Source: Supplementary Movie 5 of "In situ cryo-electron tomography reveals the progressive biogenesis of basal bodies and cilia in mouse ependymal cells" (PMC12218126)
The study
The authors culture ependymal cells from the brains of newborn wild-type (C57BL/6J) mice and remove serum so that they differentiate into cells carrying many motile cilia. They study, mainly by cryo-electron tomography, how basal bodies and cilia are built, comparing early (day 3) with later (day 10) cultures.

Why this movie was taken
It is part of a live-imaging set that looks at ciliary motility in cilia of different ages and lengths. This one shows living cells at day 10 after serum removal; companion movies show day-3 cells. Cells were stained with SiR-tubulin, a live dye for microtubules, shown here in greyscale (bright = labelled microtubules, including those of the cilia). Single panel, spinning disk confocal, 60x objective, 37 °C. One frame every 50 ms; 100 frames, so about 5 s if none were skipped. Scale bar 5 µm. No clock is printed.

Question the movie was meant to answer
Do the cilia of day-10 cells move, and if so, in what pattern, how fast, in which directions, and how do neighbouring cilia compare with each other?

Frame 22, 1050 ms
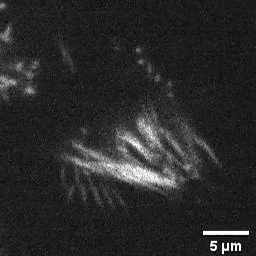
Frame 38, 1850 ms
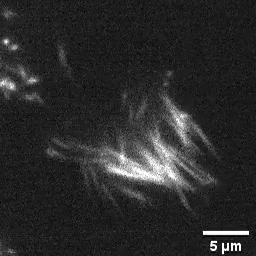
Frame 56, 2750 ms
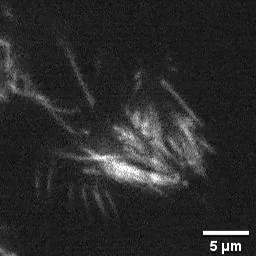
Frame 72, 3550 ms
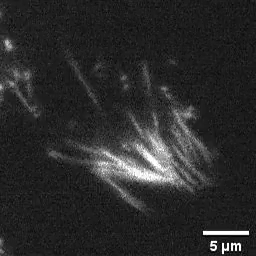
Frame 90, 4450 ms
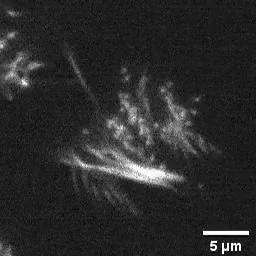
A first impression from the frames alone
The lengthwise cilia slip slowly and in one direction against the central cilia, a near-lock with very small detuning. Frames 1550 ms apart catch the same point of the apparent cycle. At 250, 1800 and 3350 ms (4900 ms from the notes) the central cilia are cut as spots each time. Over the same series the left group goes from a compact blob, to a broader patch, to a partly lengthwise bundle, to the full flat bundle. The complementary series 1400, 2950 and 4500 ms goes from a full bundle to a left-hand blob with thin strands, while the central cilia stay flat. The slip therefore looks progressive rather than a single late jump. A shift of about 0.1-0.2 cycle in about 5 s means a rate difference of only about 0.02-0.04 Hz, whichever alias is true. Such closeness with steady slip is what weakly coupled oscillators just outside locking could show, and it would be hard to see without this accidental strobing.

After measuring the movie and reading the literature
Two groups of cilia drift out of step
In the one tuft of beating brain-lining cilia filmed at day 10, the left-hand group starts nearly in step with the central group and ends about a fifth to a quarter of a beat away five seconds later, but the change is uneven and ordinary random wandering could explain it.

Three limits come first. This is one tuft in one day-10 movie. The recording covers less than one cycle of slip, so locking cannot be tested. A direct test did not separate the drift from random wandering.

What is seen is real. The tuft holds groups of cilia with different beat axes. At the start, the left bundle and the central cilia lie flat in the same frames. At the end, the left bundle lies flat when the central cilia are upright and cut as spots. The reader's frames 31 apart show this, although the centre itself no longer matches well over the longest gap.

I built a one-cycle template for each region and read phase frame by frame. With three of three training sets the left group shifts by 0.21 to 0.23 cycle against the centre, while halves of the same group differ by at most 0.034. Artificial left cilia locked to the centre never exceed 0.082, even with time-correlated residuals, and an artificial quarter-cycle ramp is recovered. Uneven frame timing cannot create a difference within a frame. Individual frames are noisy: 10 to 21 of 100 are outliers, depending on the region.

The word 'steady' fails. Phase moves early, is flat from about 1.25 to 3.25 s, then moves again; a uniform ramp gives so flat a middle in under 1% of simulations. 'In one direction' is not secure: 13 of 19 quarter-second steps go up, and a random walk fitted to short intervals predicts a spread of 0.14 cycle, making 0.21 unremarkable. The lower cilia move with the left group and the right-hand group moves the opposite way, so a changing metachronal gradient also fits. Near-locking remains a hypothesis, which I put at 0.15.

Of three other movies opened, one was phase-tracked. In this day-3 field two areas slip more than two cycles in about 5 s, but it may contain more than one cell, and one field per age says nothing about maturation.

The paper says only that long cilia tend to beat coordinately. Fig. 5d, apparently of this cell, gives 10.0 Hz, which is the sampling limit and does not fit the three-frame repeat. The true rate is undetermined.

Drift, locking and slips between flagella are well described, and cilia of one cell are known to share similar frequencies. The closest mammalian paper could not be opened. What remains is a modest measured example of a known behaviour.

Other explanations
1. Phase noise or slow wandering without a locking threshold. For: predicted SD 0.14 cycle against 0.21 seen; 13 of 19 steps up; uneven slope. Against: squared differences grow faster than linearly at long lags, hinting at a trend. Probability about 0.5.
2. A changing locked state, such as a steepening metachronal gradient across the tuft. For: right and left groups move in opposite senses around the centre, and change is largest late. Against: no independent event is seen. Probability about 0.2.
3. Coupled groups just outside locking. For: a plateau of about 2 s between two rises. Against: no full slip seen, not separable from 1. Probability 0.15.
4. Independent groups with a constant small rate difference. For: a linear fit is adequate for thin lower cilia (dBIC +1.6). Against: uniform ramp rejected for the left group (0.3-0.5% of simulations). Probability 0.08.
5. Change of waveform, beat plane or focus read as phase. For: the optical section cuts the cilia; a y-shift up to 1.6 px between window averages. Against: late left images still match the template (r 0.85). Probability 0.06.
6. Irregular or dropped frames: would shift all regions together and cannot make a within-frame difference. Centre block means stay within about 0.08 cycle of a constant rate. Probability <0.02.

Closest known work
Nearest opened: PMC4113993, Volvox flagella on separate cells: linear drift far apart, brief phase slips at mid distance, locking when close. Same: slow phase change between beating organelles of unequal rate. Differs: coupling was varied and tested there.
PMC3973360 (opened), Chlamydomonas: lag, locking, noise-triggered slips and drifts of weakly coupled flagella. Differs: organism, thousands of beats, full slips.
PMC9940908 (opened), zebrafish nose: cilia of one cell beat at similar frequencies. Differs: no subgroup phase trace in passages read.
PMC9680496 (opened), review of metachrony and of hydrodynamic and cytoskeletal coupling.
PMC3555703 (opened): rat ependymal cilia beat at 36 Hz at 37 °C, and it quotes 10.7 Hz for mouse, so 20 frames/s is unsafe.
PMC7790191 (opened): flow alignment of mouse ependymal cilia; no phase data in passages read.
Pellicciotta et al. 2020 (PMC7165462): not in the open collection, by title the closest mammalian work and an unread risk to novelty.
What is left as new: a measured partial phase shift between subgroups of one mouse ependymal tuft, in one tuft.

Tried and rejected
Narrow-window phase maps at 6.45 Hz were contaminated by the 7.1 Hz folded harmonic and appeared to wobble; replaced by whole-cycle template decoding. The neighbouring cell gave too poor a fit (variance explained 0.20). Dropped frames and sample drift were checked as causes. Uniform slip was tested and rejected. Frame-shuffled residuals in a check ignored time correlation; repeated with blocks of 6 and 15 frames, the locked null still fails to reach the measured shift. A random-walk test did not exclude wandering, so the earlier emphasis on direction was dropped. The alias (6.45 or 13.55 Hz) was not resolved. Searches in checks found no report of subgroup slip within one ependymal cell.

